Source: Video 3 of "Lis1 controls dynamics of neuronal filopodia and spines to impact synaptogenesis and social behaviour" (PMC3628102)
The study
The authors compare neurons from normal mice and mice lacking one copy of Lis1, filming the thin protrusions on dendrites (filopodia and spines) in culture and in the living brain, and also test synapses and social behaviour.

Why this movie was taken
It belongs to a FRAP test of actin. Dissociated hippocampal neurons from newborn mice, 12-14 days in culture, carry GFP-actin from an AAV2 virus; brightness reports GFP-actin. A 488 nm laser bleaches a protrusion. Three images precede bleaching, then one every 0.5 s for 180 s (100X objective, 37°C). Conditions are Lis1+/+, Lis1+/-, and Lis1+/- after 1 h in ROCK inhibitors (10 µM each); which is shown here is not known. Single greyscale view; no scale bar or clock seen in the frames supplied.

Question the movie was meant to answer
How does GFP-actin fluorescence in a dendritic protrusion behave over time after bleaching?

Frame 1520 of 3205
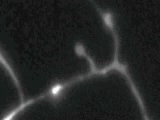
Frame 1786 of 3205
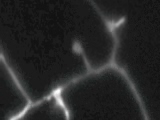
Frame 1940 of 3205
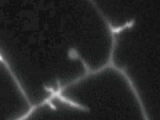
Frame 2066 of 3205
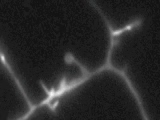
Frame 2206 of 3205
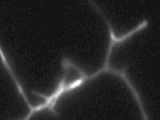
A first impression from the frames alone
The junction slides toward the hub and leaves behind a corner that bears a spur. Frames: the junction first sits at the main neurite's bend, beside a short spur. It broadens and becomes angular at about 1520-1554, then lies well toward the actin hub. The bend stays close to its original place, separated from the new junction by a distinct length of shaft, and later carries a short twig (2374, 2913-3200). The twig listed as a late event in Note 18 may be the early spur persisting or regrowing at an anchored corner. Inference: a cytoplasmic branch point should not leave its shoulder behind unless shaft is drawn out or the attachment migrates. The junction could therefore be an adhesive, zipper-like contact, or a branch base pulled along as the neurite deforms. This would change what 'branch' means here and who owns the spine.

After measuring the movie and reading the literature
Pulled nerve-branch junction appears stretched into shaft
In one junction of one cultured normal mouse neuron, a broad three-way meeting point moved toward an actin-rich hub over about two minutes and a short shaft opened between it and a corner with a small twig, most simply because the branch was pulled, although a sliding contact between two processes is not ruled out.

This is one event at one junction. What would settle it, a membrane or microtubule label or a laser cut, is not available in this movie, so the cause is inferred.

The movie is the wild-type FRAP example: the spine goes dark between frames 43 and 49 and matches Fig 3A. The figure stops at 50 s; the slide begins about 75 s after bleaching and is not described in the passages read.

The junction does move: about 18 pixels (roughly 2.8 micrometres) between frames 1100 and 3199, or 12.5 pixels if counted from frame 1393. The upper shaft where it enters the field stays put, so this is not drift. The separation between junction and spur-bearing corner grows from 3-5 to 13-14 pixels.

The first description overstates one thing. The corner is no fixed anchor: it moves 10-14 pixels itself, mainly down the frame. Nor did the two start as one point; the early junction is a triangular plate with the spur on its outer vertex. The late twig grows from that same corner, but whether the spur survived in between is untested.

A zipper of two neurites would make the new segment as bright as both together. In 9 of 9 late time bins it has only 0.50-0.66 of that. No known bundle served as a positive control, and actin can redistribute, but the spine base also keeps a constant distance from the junction in 4 of 4 bins during the slide, which a zipper running along that arm would not allow.

A contact sliding up the main neurite is harder to dismiss, because it too would carry the spine-bearing arm along. While the segment opens, a bright swelling on the upper arm comes 15 pixels closer to the junction, as a slide would give. Against it, the upper arm loses only 1.5 pixels while the right arm gains 6, so most of the new length was not taken from the upper arm in view, and actin swellings can travel. I put simple pulling of a branch base, with its plate drawn out into shaft, at about 70% and a sliding contact at about 20%.

None of four other movies shows the event, but none has matching geometry. Branch points that shift when arm tensions are unbalanced are established (PMC5478281). The addition here is one clear example with a drawn-out plate and a spur at the lagging corner.

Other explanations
T-contact (a process ending as an adhesion that slides along the main neurite): about 20%. For: the swelling-to-junction shortening during the opening. Against: upper arm loses only 1.5 px while the right arm gains 6, and the early plate. Not excluded, because one GFP-actin channel cannot show a membrane boundary.
Zipper (two neurites bundled along the new segment): about 5%. For: speed of about 1.4-2 um/min is within the published 0.3-2 um/min for zipper vertices. Against: segment signal 0.50-0.66 of the predicted sum in 9 of 9 bins, and the constant spine-base distance. Limits: no known bundle was available as a positive control; the plate gave about 1.0 in early bins (0.7-1.1 overall before 1500) but is not a bundle, and GFP-actin can redistribute. The right arm is not uniformly single: its signal is about half the sum of the other two in most bins but reaches 0.83 in bin 901 and 0.82 in bin 3151, where local actin-bright spots lie on it.
Artefact (drift, focus, codec): about 3%. Against: fixed upper shaft and steady progression over many images; repeats exist (320 detected changes in 535 kept frames), no splice seen in the sampled sheets. The remainder is unassigned.

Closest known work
PMC5478281 (Smit et al., eLife 2017; passages opened) is the nearest paper opened. Same: says that at a branch point not strongly attached to the substrate three tensions balance, and that breaking the balance gives a fast shift of the branch point and its angles, citing Bray 1979, Condron and Zinn 1997, Shefi 2004 and Anava 2009 (none opened). Also gives zipper vertex speeds of 0.3-2 um/min. Differs: olfactory axons and adhesive zippering. Left as new: one example in a hippocampal neuron with GFP-actin in which a plate opens into a shaft with a spur at the lagging corner; this detail was not in the passages read.
PMC4699001 (axon zippering; search result only): same topic.
PMC6168249 (actin blobs prefigure dendrite branching; abstract only): moving actin patches that stall where branches emerge, relevant to the swelling on the upper arm.

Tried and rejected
Path-divergence junction tracking jumped along the plate; replaced by extrapolating the spine-bearing arm. First spine-base tracker collapsed onto the junction and was discarded; the corrected one was checked by overlay and is noisy after frame 2250. Curvature-based corner position is unreliable around frames 1800-1950 and 2400-2700. Spur-prominence measure rejected because it fails on the visible early spur. Segment brightness in bins 1501-1801 (0.52-0.61) was not counted, because the sampled stretch, 6-13 px from the junction, partly passes the corner then. Total signal of the junction region was not used as evidence of conserved material. Withdrawn from the first version: that no arm ever approaches the sum of the other two, and that the later constant upper-arm distance argues against a slide during the opening.

